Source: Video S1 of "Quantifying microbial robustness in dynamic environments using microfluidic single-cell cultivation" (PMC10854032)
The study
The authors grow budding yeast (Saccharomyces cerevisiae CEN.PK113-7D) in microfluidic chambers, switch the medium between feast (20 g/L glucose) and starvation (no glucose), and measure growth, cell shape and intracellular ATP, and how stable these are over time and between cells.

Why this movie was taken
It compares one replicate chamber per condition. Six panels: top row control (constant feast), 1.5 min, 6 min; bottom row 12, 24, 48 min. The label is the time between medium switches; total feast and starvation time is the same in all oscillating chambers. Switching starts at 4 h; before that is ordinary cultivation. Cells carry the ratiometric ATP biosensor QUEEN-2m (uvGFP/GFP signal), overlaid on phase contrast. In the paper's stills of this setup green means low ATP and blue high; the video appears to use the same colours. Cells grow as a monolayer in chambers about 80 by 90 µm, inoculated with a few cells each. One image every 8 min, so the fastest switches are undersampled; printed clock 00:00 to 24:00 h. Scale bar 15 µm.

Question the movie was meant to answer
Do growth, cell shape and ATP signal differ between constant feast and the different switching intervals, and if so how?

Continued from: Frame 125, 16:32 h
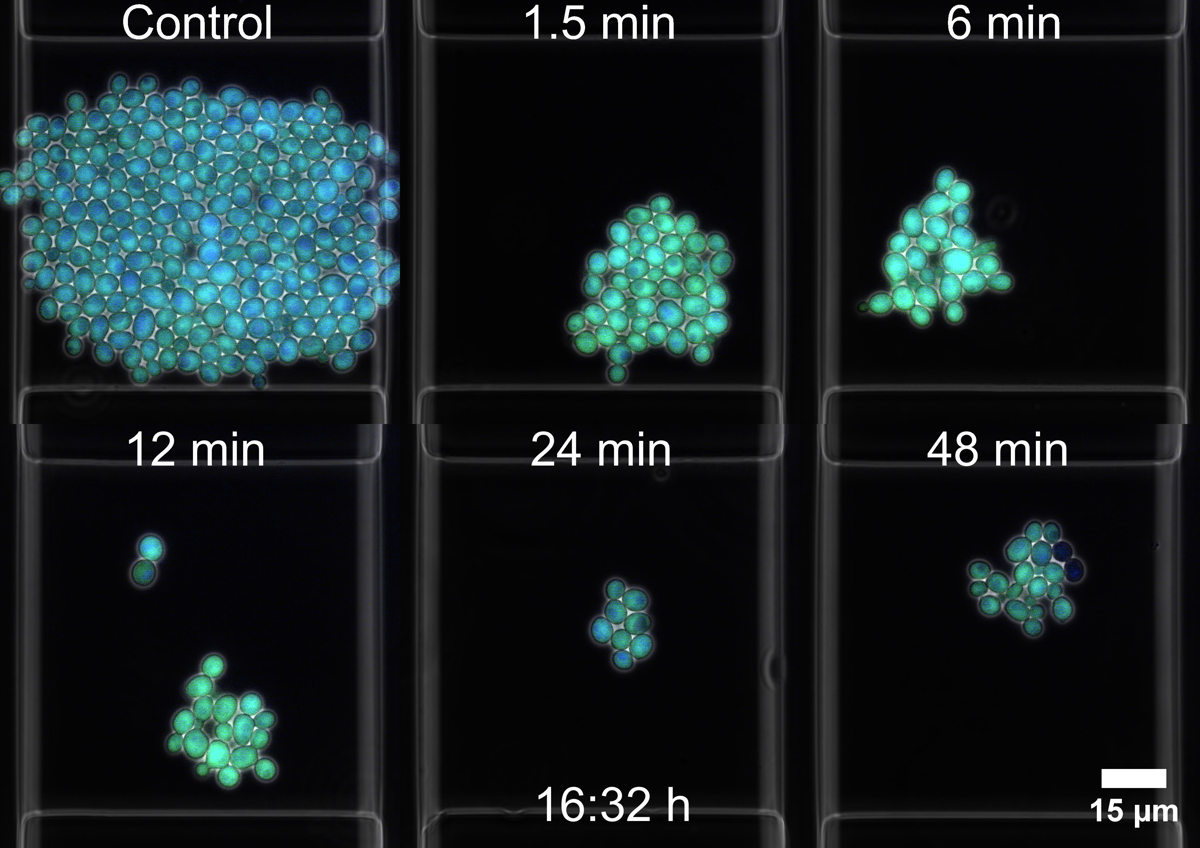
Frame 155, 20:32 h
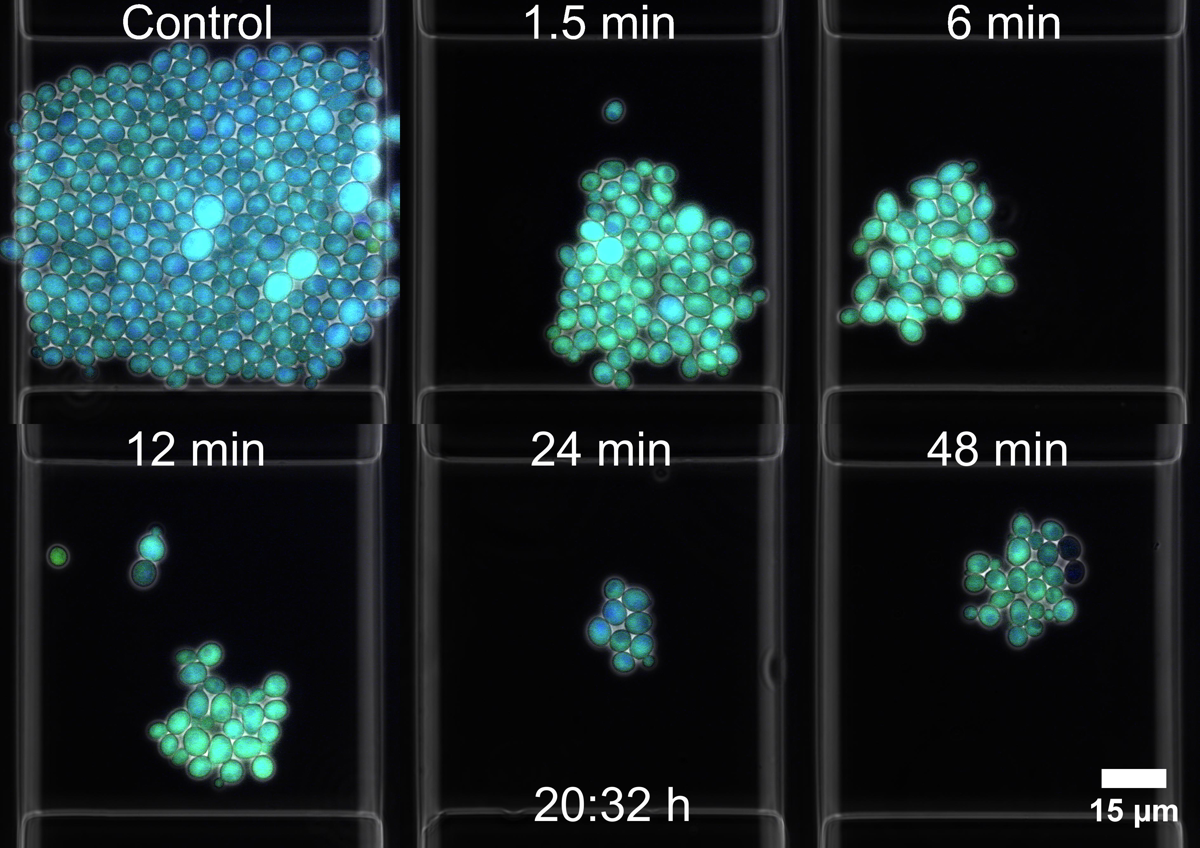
Growth is persisting under every regime, and cells that seemed arrested are re-entering the division cycle. In the 24 min colony an edge cell has carried a slowly growing bud since about 16:48, and the upper member of the long-stalled 12 min pair began budding at about 19:30. Their delay was therefore at least partly reversible, probably a prolonged G1. The 24 min cells have also changed their energy response: starvation now lowers ATP only slightly, whereas early bouts took it almost to the bottom of the sensor's range. They probably now respire reserves or spend less.

The 1.5 min colony again leads, growing from about 50 to 85 cells. That is roughly what half-time feeding predicts from the control's earlier rate, so very short bouts may cost little beyond lost feeding time. Its ATP again dipped nearly colony-wide at 20:24 and recovered by 20:32, although one large cell stayed higher.

The starving 48 min colony holds intermediate ATP rather than collapsing as in early bouts. The younger of its two signal-poor cells has grown to about 6 µm.

The control chamber is full and losing cells, so its count no longer measures growth. A few of its cells read low ATP for one to several frames, as one did from 18:24 to about 19:00, despite constant glucose. Large, very bright cells there and at 1.5 min may contain more sensor; saturation obscures their ATP. The lone low-ATP 12 min cell arrived by flow.

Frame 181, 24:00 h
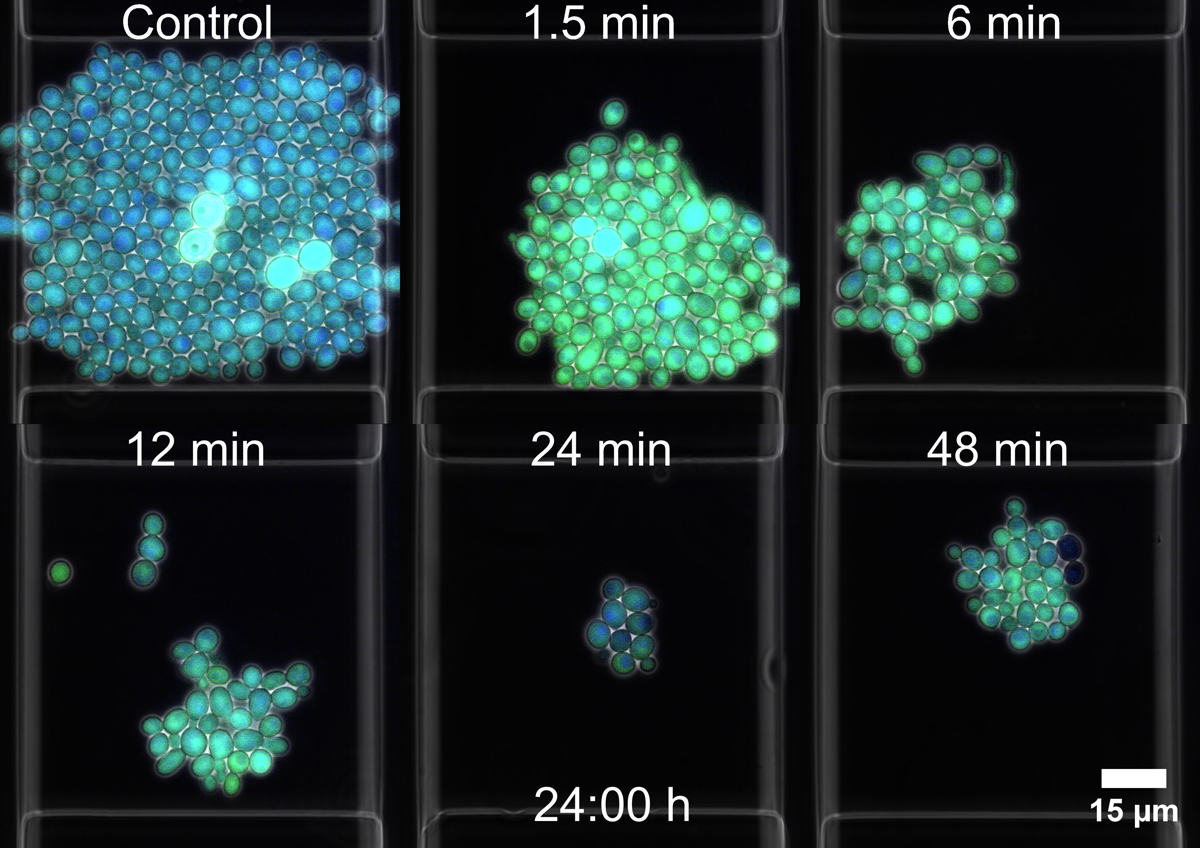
Division continues in every switched chamber, and growth still depends on how starvation is delivered. The 1.5 min colony again leads, growing from about 85 to about 130 cells; the 6, lower 12 and 48 min groups each gained roughly a quarter to two-fifths. The first 24 min bud and the bud on the 12 min upper pair have both enlarged, and further small buds have appeared on two other sides of the 24 min colony, confirming genuine return to the cycle.

At 1.5 min, ATP drops at 23:36, recovers by 23:44 and drops again at 24:00. A 3 min cycle imaged every 8 min should repeat every third frame, so these cells still track the switches. The dip keeps the phase of 04:00, when all switched chambers first starved, so glucose loss is its simplest cause, though the exact delay between switch and image is unknown. It remains the deepest dip of any regime.

The 24 min cells barely lose ATP in starvation now, and the 48 min cells keep mixed, intermediate ATP late in theirs, suggesting adaptation, perhaps respiratory. Some 24 min cells have dimmed, so their ratio is less certain. At the free edge of the 6 min colony a bud has kept growing at its tip into a thin outgrowth about 10 µm long, so polarised growth did not switch to rounding there; a thin cell at 1.5 min lies beside a giant one and may be squeezed.

The control remains high in ATP, but two touching giant cells turned bright in phase contrast at about 23:15 and look grainy inside, probably dying.

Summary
Budding yeast at 20 g/L glucose make ATP mainly by fermentation and spend much of it on growth, so removing glucose unbalances supply and demand within a minute or so. Before 4 h, every founding unit budded and QUEEN-2m mostly read high ATP, apart from one 24 min cell that dipped at 00:24 and had recovered by 00:40.

Once switching began, ATP followed the medium in every switched chamber. At 04:00 all five fell together; the 24 min colony recovered by 04:24, while the 48 min colony stayed low through its bout. Recovery stayed quick, but the falls grew shallower: within a few hours at 6 and 12 min, and between about 12 and 22 h at 24 min, where starvation ended up lowering ATP only a fifth as far as at first. Starving cells therefore learned to hold ATP, probably through respiration, reserves or lower demand. The 1.5 min colony kept the deepest dips.

Growth was affected more lastingly. The control reached about 30 cells by 08:32, 100 by 12:32 and a nearly full chamber by 16:32. The 1.5 min colony reached about 130 by 24:00. The 24 min colony went only from seven to eight cells between 08:32 and 16:32, although its cells enlarged, and budded again from 16:48.

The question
Partly answered. Constant feast clearly supports faster growth and steadier high ATP than switching (08:32, 12:32, 16:32). Among switched colonies, growth from 08:32 to 24:00 was roughly eightfold at 1.5 min, three- to fivefold at 6, 12 (lower cluster) and 48 min, and about one and a half-fold at 24 min, so it does not track interval simply. ATP cycles in all five switched chambers: over whole bouts at 24 and 48 min, and as a dip repeating every third frame at 1.5, 6 and 12 min. The 8 min sampling shows that the fast cycles are followed, not their true shape. Shape differs little by eye: most cells stay round to oval, with enlarged cells at 24 min and a few thin ones at 1.5 and 6 min (24:00). One small chamber per condition, which began with different founders and lost two cells at 48 min when switching started, cannot establish ranking or robustness.

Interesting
1. High ATP did not guarantee growth. As the 24 min cells came to hold ATP through starvation they still barely multiplied, while enlarging; the 12 min upper pair also paused from about 4 h to 19:30 before budding. A prolonged G1 in which cells gain mass slowly and save ATP could explain both. The uncoupling is fairly sure, the cause is not. Test with Whi5 localisation and a PKA or TORC1 reporter alongside QUEEN-2m, and with a respiration inhibitor given during late starvation.

2. A few control cells became large and extremely bright from roughly 16 h, as the kymograph shows, and stayed in place without obvious division, reaching about 8 µm. One touching pair turned bright in phase contrast at about 23:15, probably dying. They may be arrested cells accumulating sensor, possibly with extra gene copies or DNA. The enlargement is sure; saturation hides their ATP. Test with DNA staining, a viability dye, sensor copy number and lower exposure.

3. A 48 min cell and the bud it made at about 11:30 lost nearly all sensor signal but did not die: the bud grew to about 6 µm, and the faint remaining signal of both still rose and fell with feeding. Loss or silencing of the integrated sensor gene, with dilution by growth, is the likely cause, shared by descent. Life and kinship are fairly sure, the genetics is a guess. Test by recovering the cells and checking the sensor locus.

